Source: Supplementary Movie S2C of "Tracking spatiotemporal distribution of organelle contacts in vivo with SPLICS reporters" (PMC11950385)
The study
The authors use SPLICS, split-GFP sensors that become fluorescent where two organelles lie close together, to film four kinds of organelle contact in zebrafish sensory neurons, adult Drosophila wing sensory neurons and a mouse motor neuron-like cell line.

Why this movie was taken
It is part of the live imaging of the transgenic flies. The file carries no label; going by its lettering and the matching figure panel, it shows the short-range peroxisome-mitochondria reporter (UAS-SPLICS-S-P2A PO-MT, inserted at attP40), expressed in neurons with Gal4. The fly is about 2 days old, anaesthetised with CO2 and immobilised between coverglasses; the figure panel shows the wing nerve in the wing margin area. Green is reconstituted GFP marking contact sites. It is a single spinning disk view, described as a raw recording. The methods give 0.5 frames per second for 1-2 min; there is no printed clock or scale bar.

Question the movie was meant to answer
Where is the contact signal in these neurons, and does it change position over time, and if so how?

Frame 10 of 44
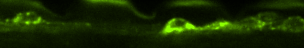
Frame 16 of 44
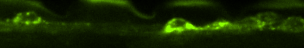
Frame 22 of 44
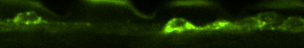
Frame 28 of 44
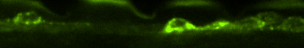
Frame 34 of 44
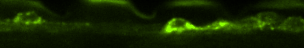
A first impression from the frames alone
One peroxisome-mitochondria contact shuttles back and forth and survives every reversal. Seen in the frames, as tracked in the notes: the contact creeps toward the cell body, steps out near 32 s, in near 42 s, out again by 54 s and back by 62 s. It stays within about a quarter of a cell-body length while neighbouring spots hold still. Known from other work: wing-axon mitochondria rarely reverse a day after eclosion, whereas peroxisomes in cultured neurons often oscillate. Inference: a peroxisome may slide along a still mitochondrion, or a tethered pair may be pulled by opposing motors. The mix of slow creep and single-frame steps suggests two kinds of movement. Two alternating fixed spots could mimic some of the steps.

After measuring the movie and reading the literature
Contact spot shuttling was already arrowed in Figure 4C
One bright spot marking where a peroxisome and a mitochondrion touch changes position back and forth beside one fly nerve cell while its three neighbours stay put, but the authors already plotted this very spot, with an arrow on it, in their Figure 4C.

What could not be shown comes first. The movie has one colour, so neither organelle is seen, and no motor or two-marker test can be run. Three closely spaced flickering sites fit the pixels as well as one moving spot (residuals 30,667 and 30,587), and four fit better (27,223); only the two-site version is disfavoured (46,356). Intensity does not prove that one contact persists: the spot touches a fixed junction spot at frame 22, and the summed signal drops after it enters the junction at frame 32.

What is seen: beside an isolated fly wing neuron, 1 of 4 measured spots in the string changes position (4.4 px against 0.9-1.8 px for its neighbours). It creeps toward the cell body over frames 1-15, jumps out by 2 px at 17, dips to the junction at 22, returns to about 50.5 px by 27-30, and retreats at 31-32. That is four direction changes, one of them at the ambiguous frame 22. Field drift is about 0.1 px. The excursion is about 0.9 um by the published bar. Timing is uncertain: Methods give 0.5 frames per second, but the figure's time bar implies about one second per frame.

I still favour real movement (about 0.85), because one compact spot advances in spatial order. One other spot in this movie supports that: a cell-body spot disappears in frames 18-32 while its neighbour brightens, then returns.

The suggested mechanisms, sliding along a still mitochondrion or a tethered pair pulled by opposing motors, are untested. Very short oscillating movements are common for peroxisomes in cultured neurons, where most mitochondria stay put, and adult wing-arch mitochondria oscillated only just after wing unfolding. That leans weakly toward the peroxisome as the moving partner. The reporter might itself hold the pair together.

Among the fly controls, a clear to-and-fro spot appears by eye in 0 of 2 mitochondrial-contact movies, and ER-plasma membrane spots move. No second fly PO-MT movie exists.

The decisive point is the source figure. Fig. 4C shows this field, arrows this very spot and prints the same zigzag. The discussion calls PO-MT movement in Drosophila cell bodies "bidirectional, oscillatory-like". Figs. 2, 3 and 6 and the supplement text add nothing that changes this. The observation is confirmed, the interpretation only partly supported, and the finding is already in the paper; what remains is an unproven persistence and mechanism reading from one spot.

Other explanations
1. Two alternating fixed spots: disfavoured (46,356 against 30,587); about 0.03.
2. Three or more closely spaced flickering sites: not excluded by fit (30,667 and 27,223). Against it: only one compact spot is seen in nearly every frame and it advances in spatial order; about 0.12.
3. Drift: excluded; under 0.01.
4. Identity swap with the junction spot at frame 22: possible, since the two touch and intensity bookkeeping is too noisy; about 0.15. It would break "survives every reversal" and leave the movement.
5. Peroxisome sliding on a still mitochondrion, tethered pair moving together, or a local bend of the process: not separable in one colour. The neighbours at x=63, 75 and 88 do not follow, which speaks against the whole process swinging.
6. Split-GFP holding the organelles together: plausible from general knowledge, untested; weakens any claim on natural contact lifetime.
7. Two kinds of movement (creep and jump): weak, a few jumps in one track at 1-2 s per frame.

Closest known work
Nearest: PMC11950385 (source, opened): same spot, same kymograph, "bidirectional, oscillatory-like". Left as new: only the unproven reading that one contact persists through every reversal, and its mechanism.
PMC6307868 (opened): in cultured hippocampal dendrites 59% of peroxisomes make very short (1-5 um) movements, many oscillating, while 75% of mitochondria are static. Same scale and pattern; peroxisomes, not contacts.
PMC4732301 (opened): fly wing-arch mitochondria show short-range oscillation just after wing unfolding and not at later stages. Same nerve; other organelle, other region.
PMC5888202 (opened): MIRO1-mediated pulling on tethered peroxisomes in mammalian cells; mechanism precedent only.
PMC7699637 (opened): earlier SPLICS paper, ER-MT contacts moving in vivo; other organelle pair.

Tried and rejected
Drift, duplicates and bleaching: none explains the motion. Fixed-spot models: two rejected, three or four not rejected. Two spots present at once: adding a second spot reduces the residual modestly in most frames 16-32 (for example 1156 to 1099 in 16, 1604 to 1561 in 18), more in 31 (939 to 665), where the spot is blurred; not decisive. Intensity conservation at the junction: inconclusive at 22, against at 32-33. Blob tracker across movies: discarded, it failed to seed the mobile spot and switched labels. Ridge tracker: finds the mobile spot, but fails in crowded LY-MT and ER-MT strings. Supplement images: not available.

